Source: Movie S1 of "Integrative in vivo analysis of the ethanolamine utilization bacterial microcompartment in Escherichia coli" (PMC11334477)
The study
The authors combine genetics, microscopy, proteomics and flux analysis to study the ethanolamine utilization (Eut) bacterial microcompartment, a protein-shelled enzyme compartment encoded by the eut operon, in E. coli K-12 W3110.

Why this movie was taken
It is part of the live fluorescence imaging of a Eut enzyme. The strain is W3110 eutC-GFP: wild type, with a eutC-GFP fusion added at a neutral chromosomal site under an anhydrotetracycline (aTc)-inducible promoter. EutC carries an N-terminal peptide thought to target it into the microcompartment. Green is EutC-GFP. Cells were grown with glycerol, ethanolamine as nitrogen source and vitamin B12, most likely with 8 ng/mL aTc (the dose is inferred from where the text cites the movie). They were sampled in stationary phase and placed on an agarose pad without carbon or nitrogen source. Single-panel epifluorescence at room temperature, one image every 5 s for 30 s (7 frames). Scale bar 2 µm.

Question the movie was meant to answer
How is EutC-GFP distributed inside living cells, and does that distribution change over seconds?

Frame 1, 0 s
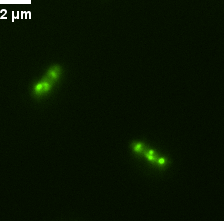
Each E. coli cell here has probably built the Eut pathway during growth, because ethanolamine and B12 together activate the eut operon through its regulator EutR [PMC5349107]. EutC is the small subunit of ethanolamine ammonia-lyase, the B12-dependent enzyme that splits ethanolamine into ammonia, which supplied the growing cell's nitrogen, and acetaldehyde. In the established model, a protein shell encloses this enzyme with its downstream partners, so that toxic, volatile acetaldehyde is converted before it escapes. The pad supplies no ethanolamine, so the pathway may now be nearly idle. EutC-GFP, made from a separate aTc-driven copy, reports where the enzyme collects.

At this moment both cells hold much of their EutC-GFP in discrete foci above a weaker cytoplasmic haze. The lower cell has a compact bright focus near one pole, two close together around mid-cell, and a broader patch toward the other pole that may be several unresolved bodies. The upper cell has two adjacent foci near one end and a fainter one toward the other. Its haze is about as strong as the lower cell's, but its foci are blurrier, probably because they lie further from the focal plane. The haze could be unassembled protein or out-of-focus foci.

The foci are probably microcompartments, typically 100–200 nm across and so too small to resolve here, but one focus could be a cluster, and this frame alone cannot exclude protein aggregates. The coming seconds test whether these bodies stay anchored or move through the cytoplasm.

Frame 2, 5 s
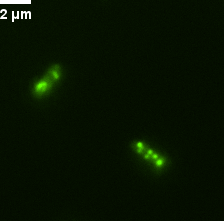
The EutC-GFP bodies are mobile within the cytoplasm and rearrange in under 5 s, with no sign of a fixed scaffold holding them all in place. In the lower cell, the broad polar patch now resolves into a bright focus and a dimmer neighbour, supporting the earlier guess that it held several bodies. Mid-cell shows three foci instead of two, while the focus near the opposite pole has shifted by roughly 0.2 µm. In the upper cell, the two adjacent foci now blur into one elongated signal.

The cells stay put while their foci shift in different directions, so this is internal movement, probably random diffusion of large particles hemmed in by nucleoid and crowded cytoplasm. The extra foci probably separated from neighbours or entered the focal plane; assembly of new compartments in 5 s is unlikely. The apparent merger is probably overlap, not fusion.

Several separate bodies fit microcompartments better than one large aggregate. In Salmonella, wild-type Eut microcompartments are highly dynamic, whereas without EutQ or certain shell proteins the enzyme cargo collapses into a single polar aggregate [PMC12487888]. Mobility alone is weaker evidence, because protein aggregates also diffuse in E. coli [PMC3636022], and neither point proves shell enclosure.

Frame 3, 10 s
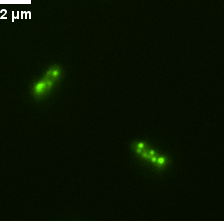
The EutC-GFP bodies keep jostling but mostly stay in their own neighbourhoods, as large particles diffusing in a crowded cytoplasm would. The lower cell again shows about six, in much the same order along its length. If nearest positions mark the same bodies, most moved about 0.1–0.2 µm. The bright focus near one pole and its neighbour shifted about 0.2 µm in opposite directions across the cell's width, which argues against cell drift or shared directed transport.

That bright polar body moved nearly 0.2 µm in each interval, yet lies within 0.1 µm of where it began, so its motion looks confined. Single steps give roughly 0.001 µm²/s, but only as an apparent value: a confined body may move faster between frames. In E. coli, protein aggregates about 50–270 nm in radius diffuse at roughly 0.0001–0.0008 µm²/s [PMC3636022]. A slow pace therefore does not distinguish microcompartments from aggregates, nor require a special stationary-phase slowdown.

In the upper cell, the elongated signal gives way to a more compact polar focus and a dimmer one toward mid-cell, supporting overlap rather than fusion. At its other end, a diffuse focus becomes compact and much brighter, probably by moving into focus. One mid-cell focus in the lower cell has dimmed into a smear, probably by leaving focus rather than disassembling.

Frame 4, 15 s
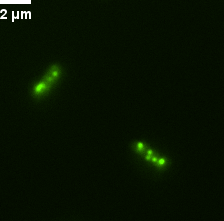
The EutC-GFP bodies move unevenly over these 5 s: in the lower cell, the bright bodies near the two poles barely shift (under about 0.1 µm), while one mid-cell focus moves roughly 0.15 µm and now sits beside another. Brightness does not explain the difference. The dimmer focus beside one bright polar body moves only about 0.05 µm, and that polar body itself moved nearly 0.2 µm in each earlier interval. Chance steps or passing differences in local crowding are therefore likelier than slower diffusion of larger bodies.

The mid-cell smear has given way to a distinct focus, up to about 0.3 µm away. If it is the same body, this supports the earlier idea that it left focus rather than disassembled. The dim companion near one pole has become a tail on its bright neighbour, again probably overlap.

In the upper cell, the polar signal stays in place but stretches along the cell, as two overlapping bodies moving slightly apart would make it do, while fainter foci change position. Their identities cannot be followed at this sampling. Neither cell shows net movement of its bodies toward one end.

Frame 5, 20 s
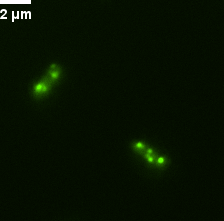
The EutC-GFP bodies keep rearranging locally, and their steps still differ within one cell. In the lower cell, the focus beside one polar body appears to jump about 0.25 µm toward mid-cell, widening the gap from about 0.5 to 0.7 µm. Alternatively, it left focus while its mid-cell neighbour moved about 0.2 µm. The bright bodies near the poles shift only about 0.1 µm or less, little enough to include slight cell drift. The other, dimmer mid-cell focus moves just as little, so small steps are not peculiar to bright or polar bodies, and five-second sampling cannot separate size from local crowding.

At the other pole, the tail on the bright body now lies on a different side, as expected if a separate, dimmer body is moving around it.

In the upper cell, the elongated polar signal resolves into two adjacent foci, again favouring overlap over fusion. A faint focus becomes distinct at the opposite pole as the one nearer mid-cell fades, probably through focal changes; new assembly or disassembly need not be invoked.

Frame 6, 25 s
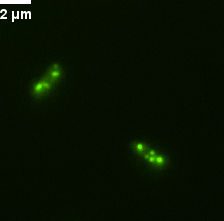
The EutC-GFP bodies reverse and diverge rather than keep heading one way, which is what confined random motion predicts. In the lower cell, the gap that opened beside one polar body partly closes as that body and its mid-cell neighbour approach each other by under 0.1 µm apiece. The other, dimmer mid-cell focus moves nearly 0.2 µm, and the faint smear between them sharpens into a separate dim focus, by entering the focal plane or because its brighter neighbour moved away.

The bright body at the opposite pole shifts about 0.1 µm and loses its tail, so its companion now overlaps it or is out of focus. Its step is similar to those of the other polar body and its mid-cell neighbour, so steps still do not sort by brightness or position.

In the upper cell, the dimmer of the paired bodies moves about 0.25 µm across the cell while its bright partner stays put. Neighbours that move independently are probably separate particles, and close approach has not produced clear, lasting fusion.

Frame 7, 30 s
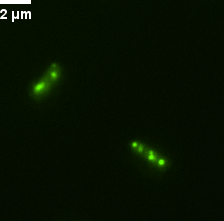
The EutC-GFP bodies at both ends of the lower cell move outward, in opposite directions, so whole-cell drift cannot explain it. One shifts about 0.2 µm poleward, widening the gap to its mid-cell neighbour. At the other pole, the bright body gives way to a compact focus nearer the pole and a dimmer smear near its former position. Either it moved about 0.35 µm and uncovered its companion, or it dimmed out of focus while the companion emerged. On the first reading, a bright polar body takes one of the longest steps of the sequence, so such bodies are not permanently held in place.

At mid-cell, two bodies draw close and the dim focus disappears, perhaps by overlapping the brighter one or leaving focus. In the upper cell, the pair blurs into one elongated signal again, as reversible overlap predicts.

Over 30 s, EutC-GFP stays concentrated in several mobile bodies, without sustained directed transport or clear coalescence. This fits diffusing microcompartments, but motion alone cannot show that shells enclose the enzyme.

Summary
The ethanolamine ammonia-lyase subunit EutC works, in the established model, inside a protein shell that keeps toxic acetaldehyde near the enzymes that consume it. EutC-GFP reports where this enzyme collects. Neither shell nor metabolism is visible here.

At 0 s, both cells concentrate EutC-GFP in several bodies above a weaker haze of similar strength; the upper cell's foci are blurrier. By 5–10 s, the lower cell's broad polar patch resolves into separate foci, and about six bodies are visible along that cell. Through 15–25 s, neighbours approach, separate and reverse direction, mostly by 0.2 µm or less per interval, while the cells stay nearly still. By 30 s, bodies at the lower cell's two ends have shifted outward, and a pair in the upper cell blurs together again.

Confined diffusion in crowded cytoplasm probably explains this: bodies that can be followed end up no further away, on average, after 10–15 s than after 5 s. Foci that appear or vanish have probably crossed the focal plane or overlapped. Distances are approximate because the scale bar may be cropped.

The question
EutC-GFP is unevenly distributed: it collects in several discrete bodies near the poles and mid-cell, with weaker diffuse signal between them. This distribution changes within seconds, although the bodies mostly remain in their neighbourhoods. The movie answers both points clearly for these two cells. The frame at 0 s shows the clustering; 10, 15, 25 and 30 s show the rearrangement most plainly.

The movie answers only partly how the bodies move. Five-second sampling in one plane leaves identities uncertain, and seven frames cannot establish a diffusion law. Nor can it show that the bodies are shell-enclosed microcompartments. Several separate bodies argue against the single polar cargo aggregate seen in Salmonella lacking EutQ or certain shell proteins [PMC12487888], but protein aggregates also diffuse slowly within confined regions of E. coli [PMC3636022]. A shell marker or shell mutant is needed for comparison.

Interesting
1. The lower cell keeps bodies near both poles and mid-cell, often with a dim stretch between one polar group and mid-cell. The nucleoid may restrict them, as it does protein aggregates in E. coli [PMC3636022]. Confidence is low, since 10 s shows signal in that stretch. Nucleoid labelling, then compacting or expanding the DNA, would test this.

2. Bodies differ in brightness, and both cells keep a haze between them. Loading, body size or clustering may vary, and aTc-driven EutC-GFP may exceed packaging capacity. The differences are visible, but focus probably contributes, especially in the blurrier upper cell; the cause is uncertain. Steps do not sort consistently by brightness, so mobility gives no clear sign of size. Z-stacks, aTc titration, shell co-labelling and correlative electron microscopy could separate these explanations.

3. Small steps are punctuated by possible larger ones: about 0.25 µm at 20 s and 0.35 µm at 30 s in the lower cell, and 0.25 µm at 25 s in the upper. These could reflect escape from local cages in glass-like cytoplasm. Confidence is low because swapped identities explain them equally well. Faster three-dimensional tracking in growing, stationary and energy-depleted cells, with inert particles of matched size, would test this.

